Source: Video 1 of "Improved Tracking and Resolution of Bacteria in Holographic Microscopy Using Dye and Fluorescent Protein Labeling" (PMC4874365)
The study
The authors use a custom off-axis Mach-Zehnder digital holographic microscope (100x, NA 0.7 objectives; 405 or 488 nm laser) to image bacteria and a microalga, with and without dyes or a fluorescent protein, and test what labelling does to amplitude and phase contrast.

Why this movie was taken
It is the no-dye amplitude case, for comparison with dye-labelled cells. Live Vibrio alginolyticus, a small marine bacterium (about 1 × 2 µm) with a single polar flagellum, are in liquid motility medium at room temperature. Grey levels are amplitude numerically reconstructed from holograms, equivalent to transmitted light; there is no fluorescent marker. Single panel. The matching figure shows one reconstructed z-plane, with successive frames 0.14 s apart (7 per second); the movie is probably the same, but its file has no descriptive caption. There is no printed clock or scale bar. Camera sampling is about 44 nm per pixel, but the movie may have been rescaled. Its laser wavelength is not stated explicitly.

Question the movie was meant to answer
How do unlabelled bacteria appear in amplitude images, and how does their appearance change over time?

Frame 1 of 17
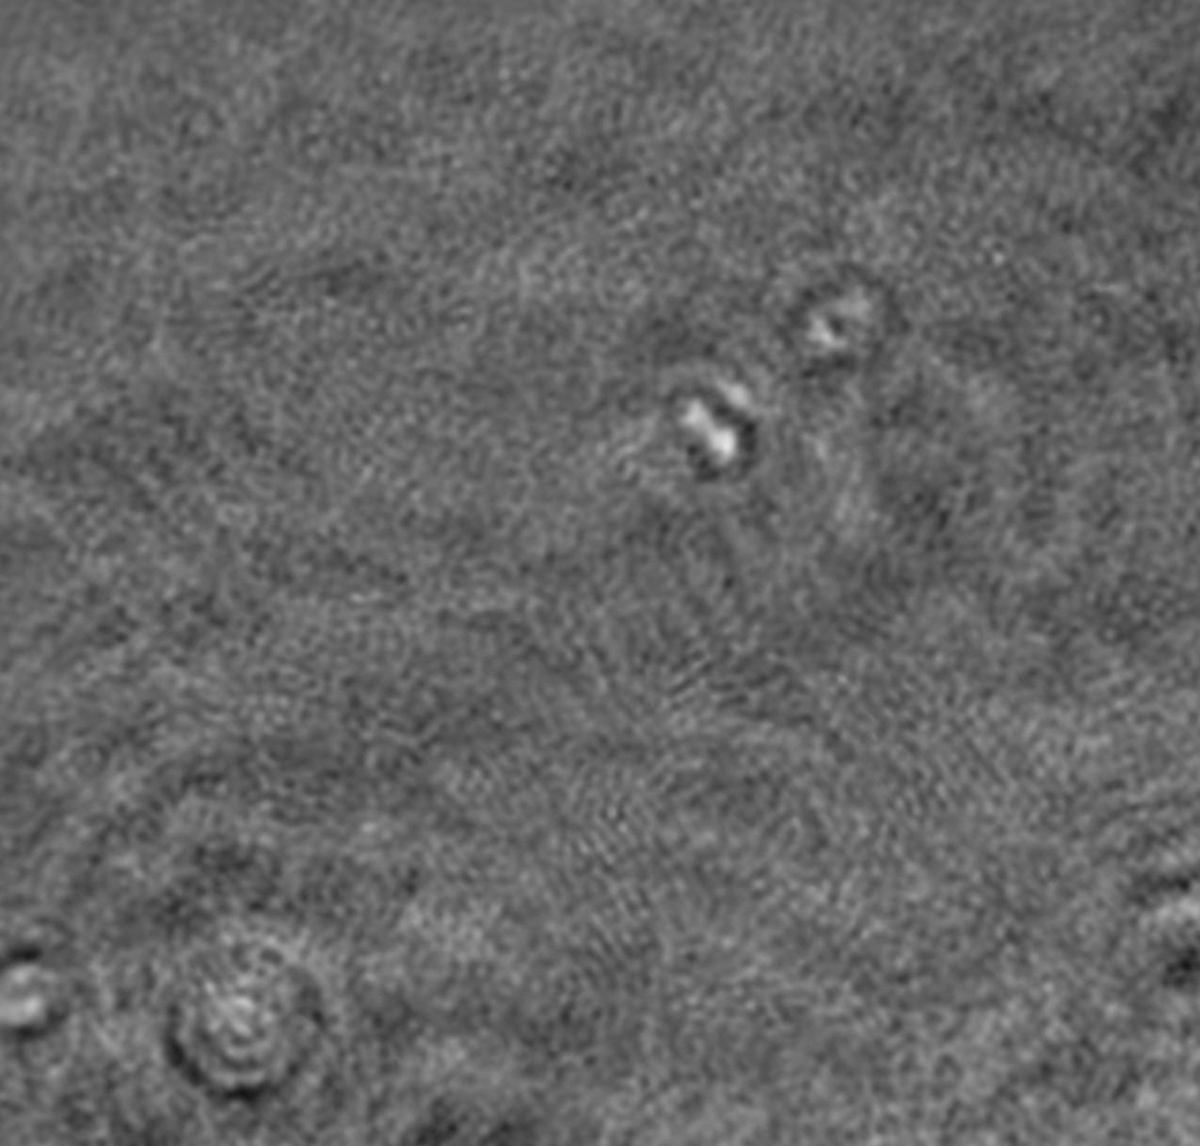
These are live Vibrio alginolyticus, small marine rods suspended in liquid. Each normally swims with one sheathed polar flagellum, turned by a motor that runs on sodium ions flowing into the cell. Other work shows that one rotation sense pushes the cell forward and the other pulls it backward, and that a flick of the flagellar base as forward swimming resumes reorients it. The flagellum is far too thin to see here, so only the cell bodies can report motility.

An unstained bacterium absorbs almost no visible light. Its protein-rich cytoplasm is slightly denser optically than the medium, so it mainly delays and scatters light, and its amplitude signal should depend on its depth and tilt as well as its structure. The movie tests how visible such cells are without dye, and how steady that appearance is.

At this moment the cells probably lie at several depths. One appears as a compact, elongated bright body with dark flanks, probably a rod near the reconstructed plane. Its neighbour is fainter and broken up, while a ringed pattern far from the pair suggests a cell well out of focus. The two-lobed brightness need not mean internal compartments or division. A single frame cannot show which cells are swimming.

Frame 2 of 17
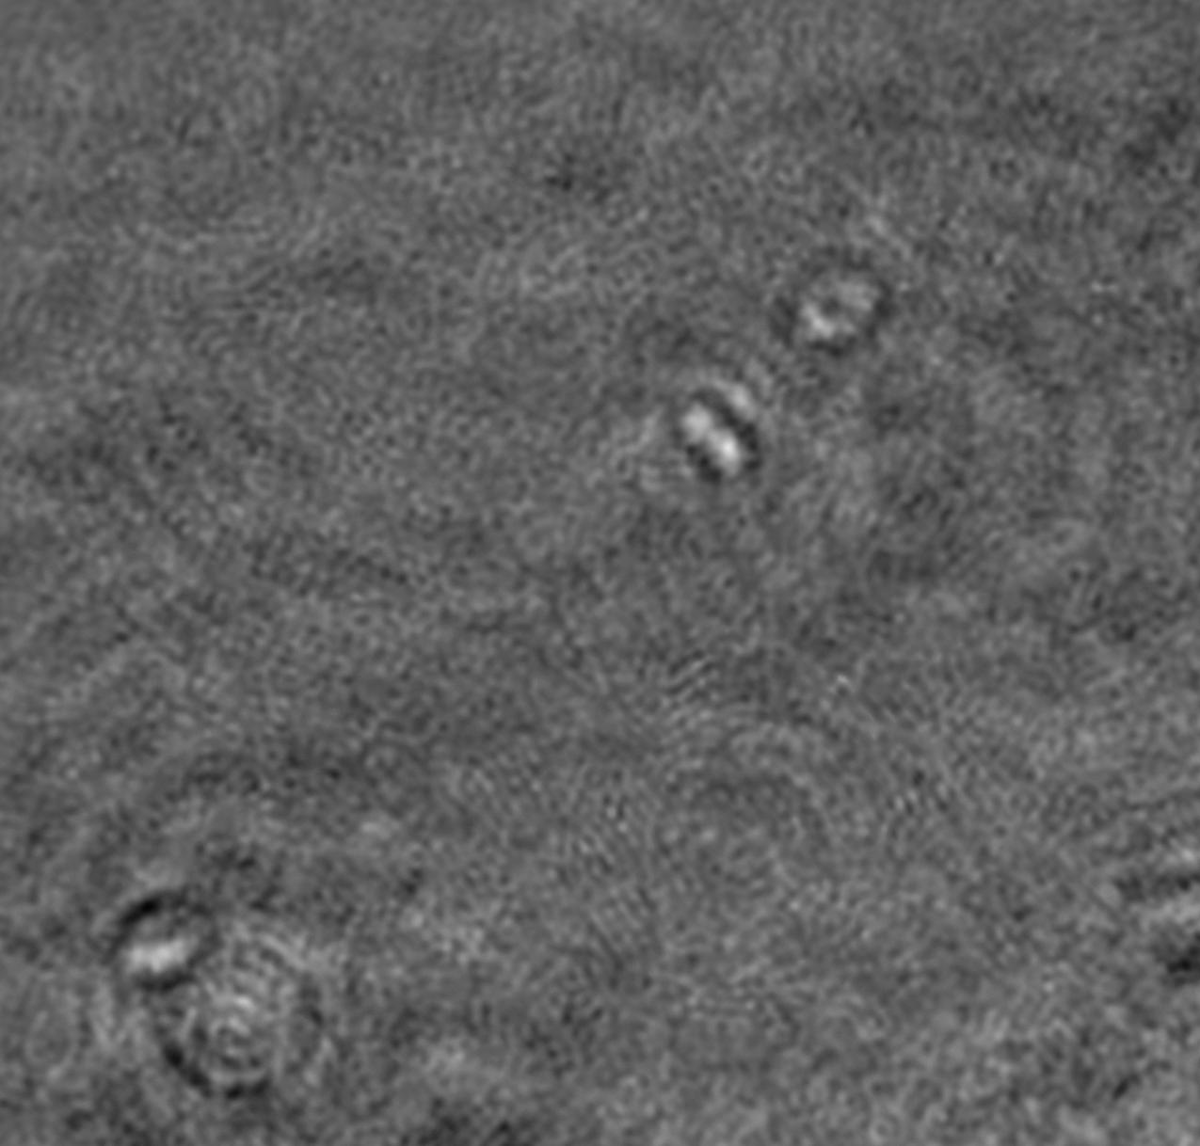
One bacterium is swimming: the cell that was at the edge of the field has most likely advanced about three body lengths, to beside the ringed pattern. If the frame interval is 0.14 s and the 44 nm sampling holds, that is roughly 6 µm, or about 45 µm/s, close to the average of about 55 µm/s reported for this species [PMC4640873]. Brownian motion would carry a cell this size only a fraction of a micrometre in that time, and bulk flow would have swept the pair along too. The sodium-driven polar motor is therefore probably turning, although the frames cannot show whether the flagellum is pushing or pulling. The swimmer now shows a bright band beside a dark arc, which probably reflects a new tilt or depth.

The pair has barely moved. Its fainter member has shifted by roughly 0.8 µm and now looks more like a closed ring, as a change in depth or tilt could produce. The larger ringed pattern stays put, so it could be an attached cell or a fixed particle.

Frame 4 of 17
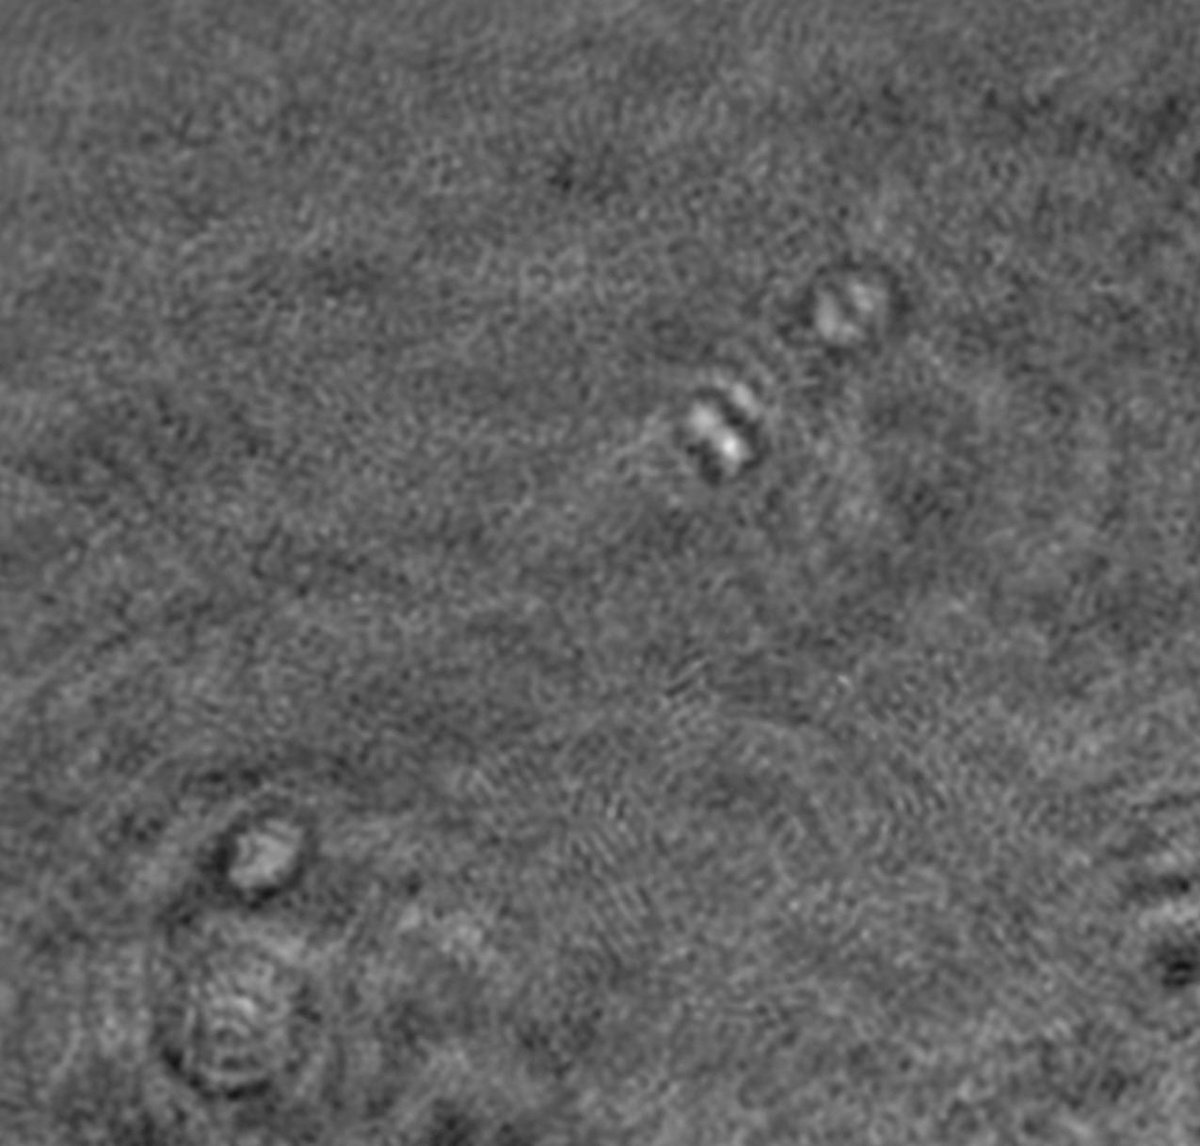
The swimming bacterium is still travelling, which supports active propulsion. It has left the flank of the ringed pattern and now lies just beyond it, about 6 µm from its last position. The image in between is an exact repeat, so this is one recording interval and the speed is about 41 µm/s if the sampling and 0.14 s hold. That is close to the first estimate, so the motor has kept up its drive. Its course has bent by only about 10–15°, so nothing here suggests a reversal or flick.

Its band and dark arc have become a broad, fairly even bright body with a dark rim. This is probably the same rod at a new tilt or depth, since its mass could hardly change in a seventh of a second.

The fainter member of the pair has shifted by about 0.6 µm, its ring now split into two lobes, which Brownian jostling could explain. Its brighter neighbour and the ringed pattern hold position, so either may be attached to a surface.

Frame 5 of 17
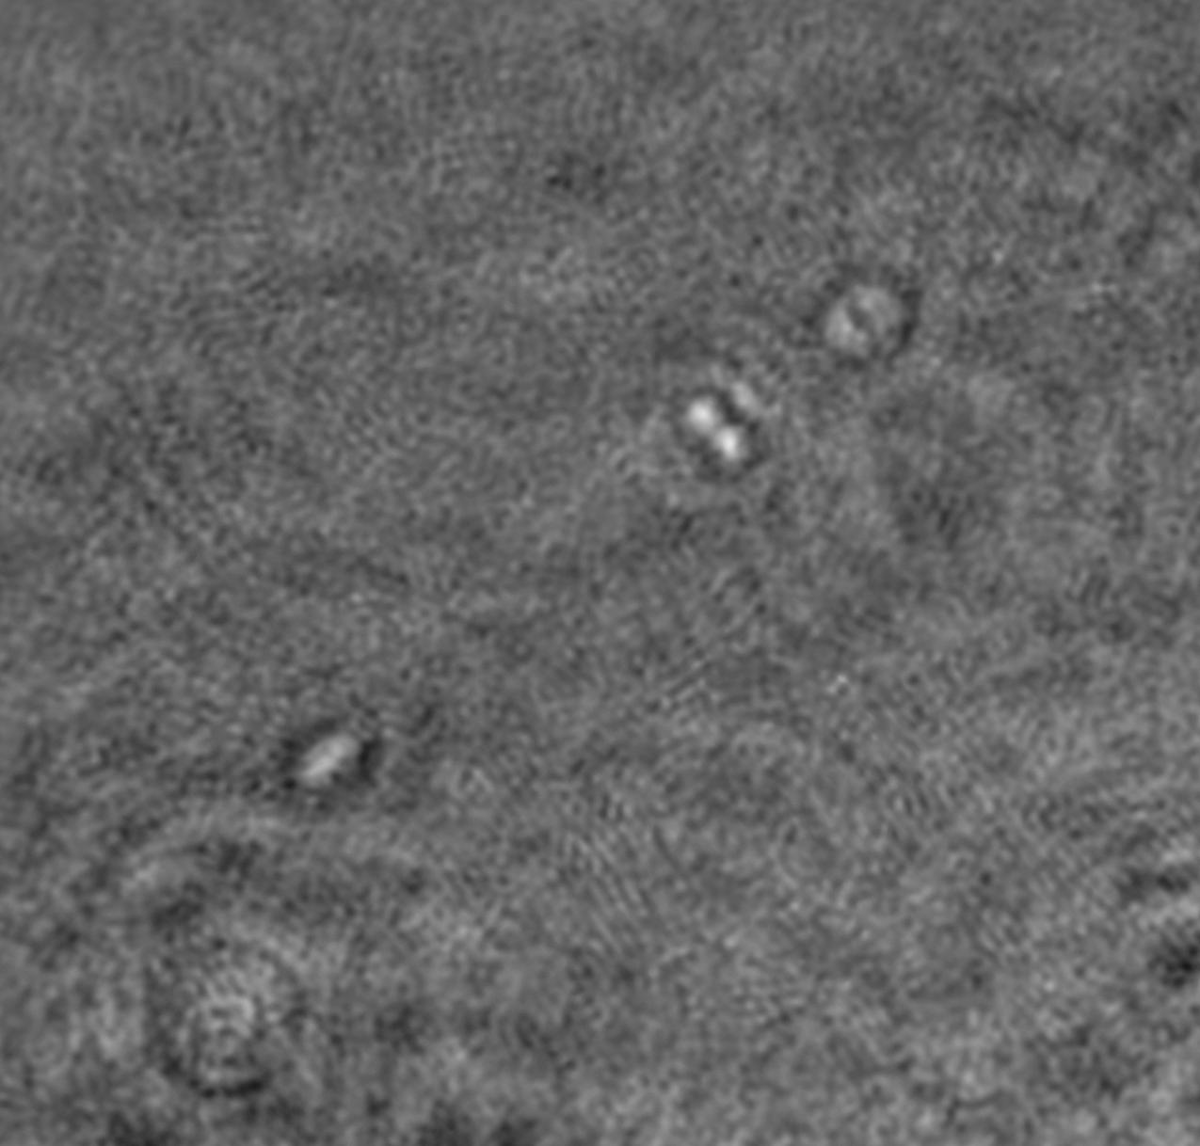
The swimming bacterium is still under power and is moving within about 20° of its own long axis, as expected when a single polar flagellum drives a rod. It has gone about 6 µm farther from the ringed pattern, or about 41 µm/s if the 0.14 s interval and sampling hold, the same as in the previous step. Its course has bent by another 20° or so, as a gradual turn rather than a flick. Without seeing the flagellum, we still cannot tell pushing from pulling.

The broad, rounded body has narrowed to a bright rod about 1 × 2 µm, the species' real size. The cell has probably come closer to the reconstructed plane, lies flatter in it, or both.

The fainter member of the pair shifts by about half a micrometre and looks ring-like again, still plausibly Brownian. Its neighbour stays in place while its two lobes separate more clearly, so even a cell that is not travelling varies in amplitude, perhaps through slight rocking.

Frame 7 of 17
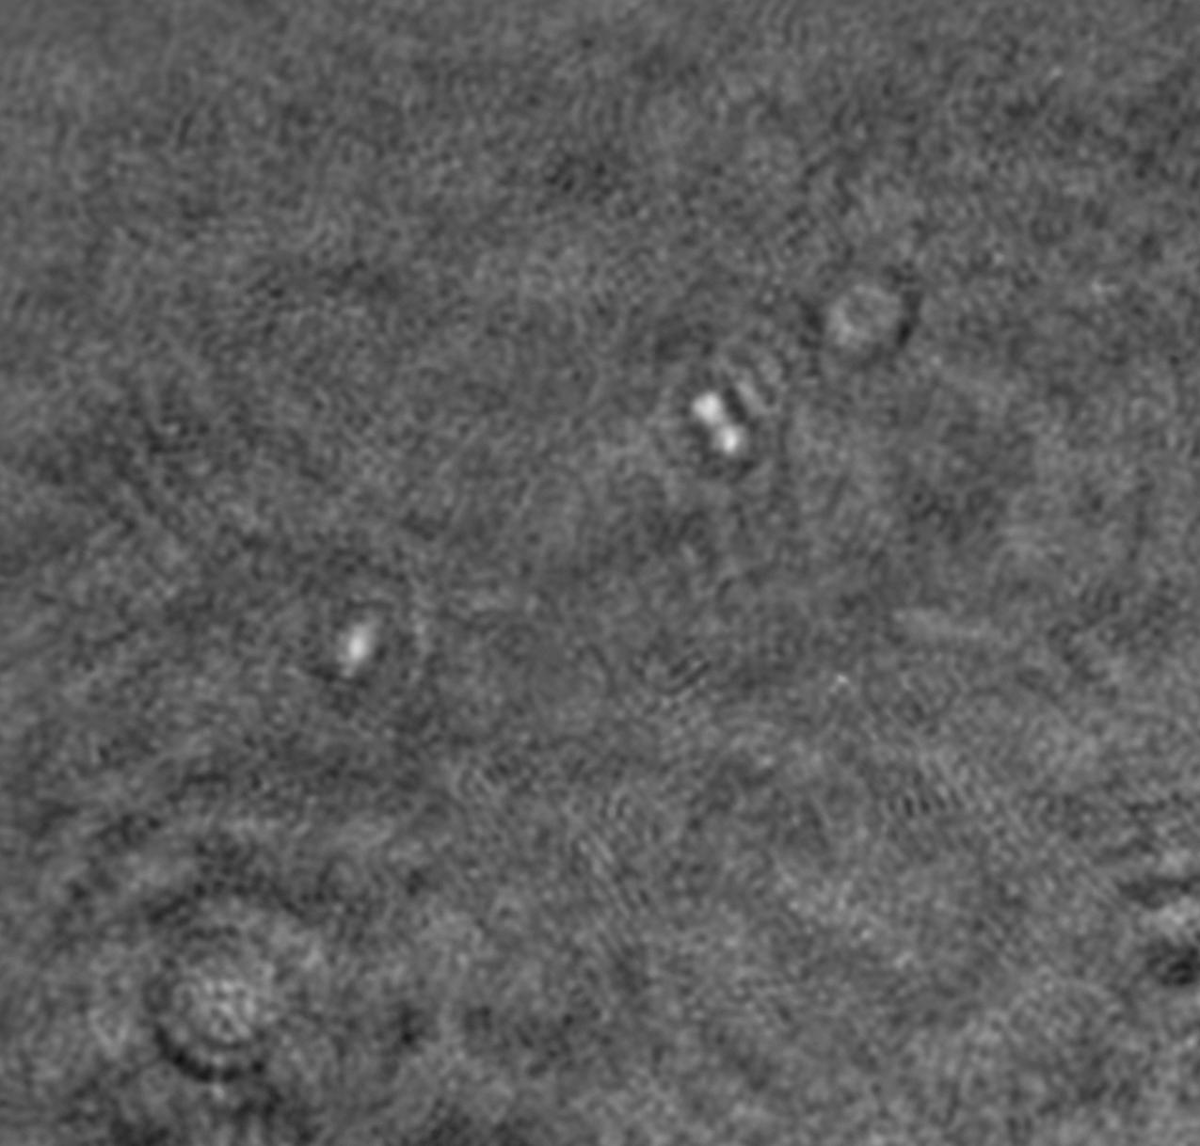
The swimming bacterium has turned as it advances: its long axis appears rotated by roughly 30°, and it now points nearly along the path covered since the last view, which itself bent by about 17°. A gentle curve fits better than a sharp flick. Rotational Brownian motion could contribute to such a turn, and a change of tilt may exaggerate the body's apparent rotation. Another possibility is a nearby surface, where this species is known to circle during backward swimming.

The advance is about 5.3 µm, near 37 µm/s, because the intervening image is an exact repeat; the motor shows no clear slowdown. The narrower, more concentrated bright body probably reflects a new depth or tilt.

A second cell is probably swimming far from the reconstructed plane. Its pattern, a very faint set of rings over 10 µm wide that stands out only against the static background, has moved about 9 µm in the same interval, across the first swimmer's heading.

The brighter member of the pair rotates slightly in place, consistent with rocking, while its neighbour barely moves as its interior contrast softens. The large ringed pattern shifts by about 0.6 µm, which weakens my earlier suggestion that it is fixed.

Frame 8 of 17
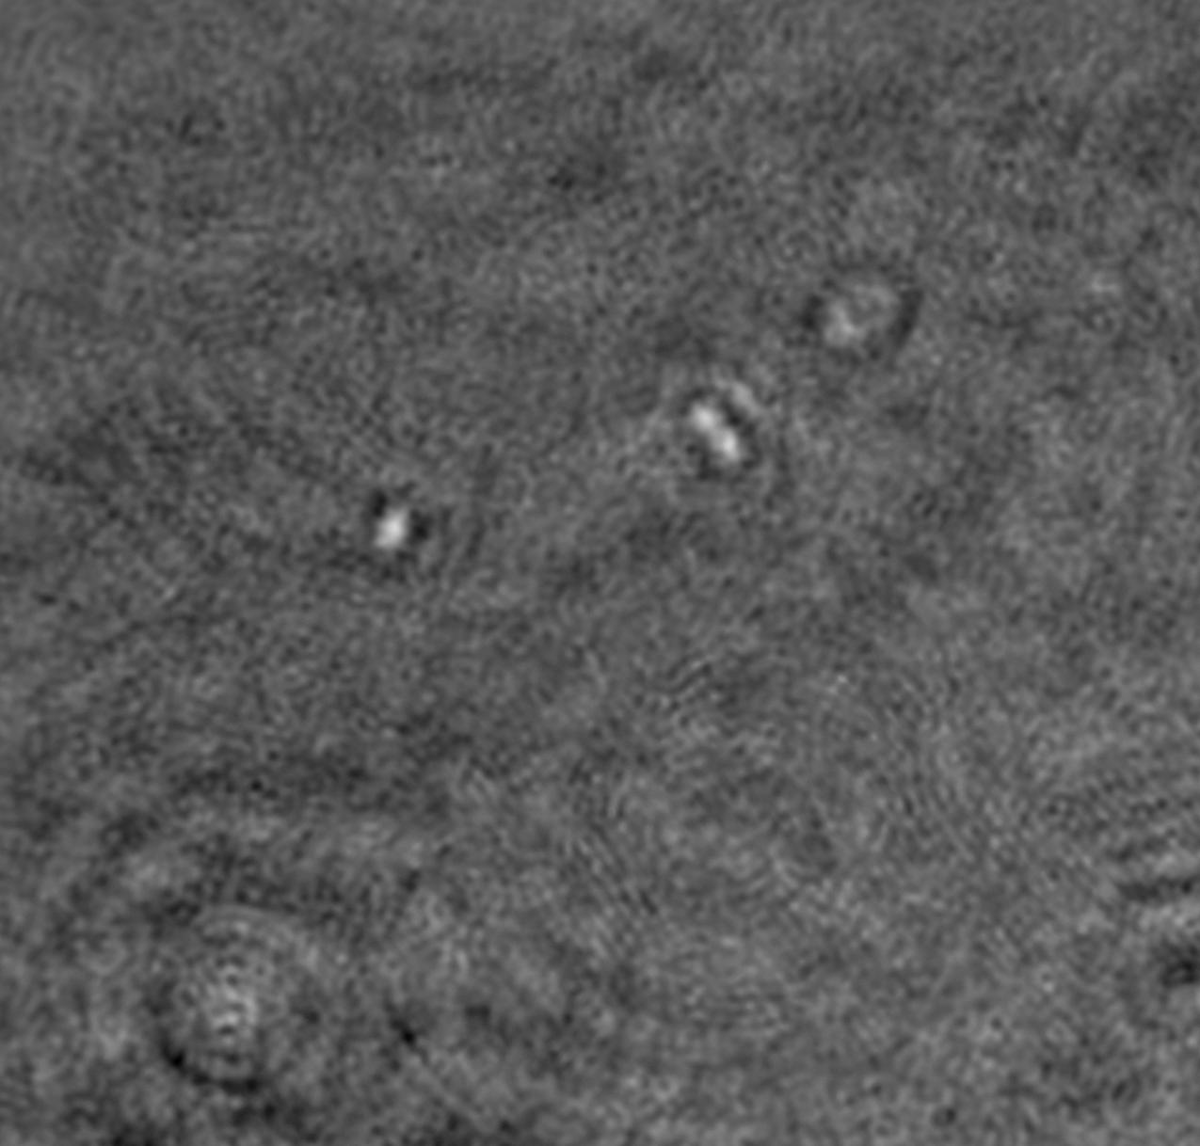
The swimming bacterium keeps up its drive and follows the heading its body already had: it advances about 5.7 µm nearly along the long axis it showed in the previous frame. That is about 40 µm/s if the sampling and 0.14 s interval hold, with no sign of a reversal or flick. Every recorded step so far has been between 5 and 7 µm, so the motor has probably turned at a fairly steady rate throughout.

The second, deep-lying cell is also still travelling: its faint rings have moved another 9 µm or so, roughly 65 µm/s, at a large angle to the first swimmer. Two cells going different ways, past a pair that stays put, are better explained by separate flagellar motors than by a current.

The first swimmer's bright body stays compact, with dark patches ahead and to one side. A rod cannot change shape that fast, so it has probably tilted or changed depth.

The pair remains in place. The brighter cell's two lobes draw slightly together without merging, and the fainter cell's interior becomes uneven again; small changes of tilt or depth could produce both.

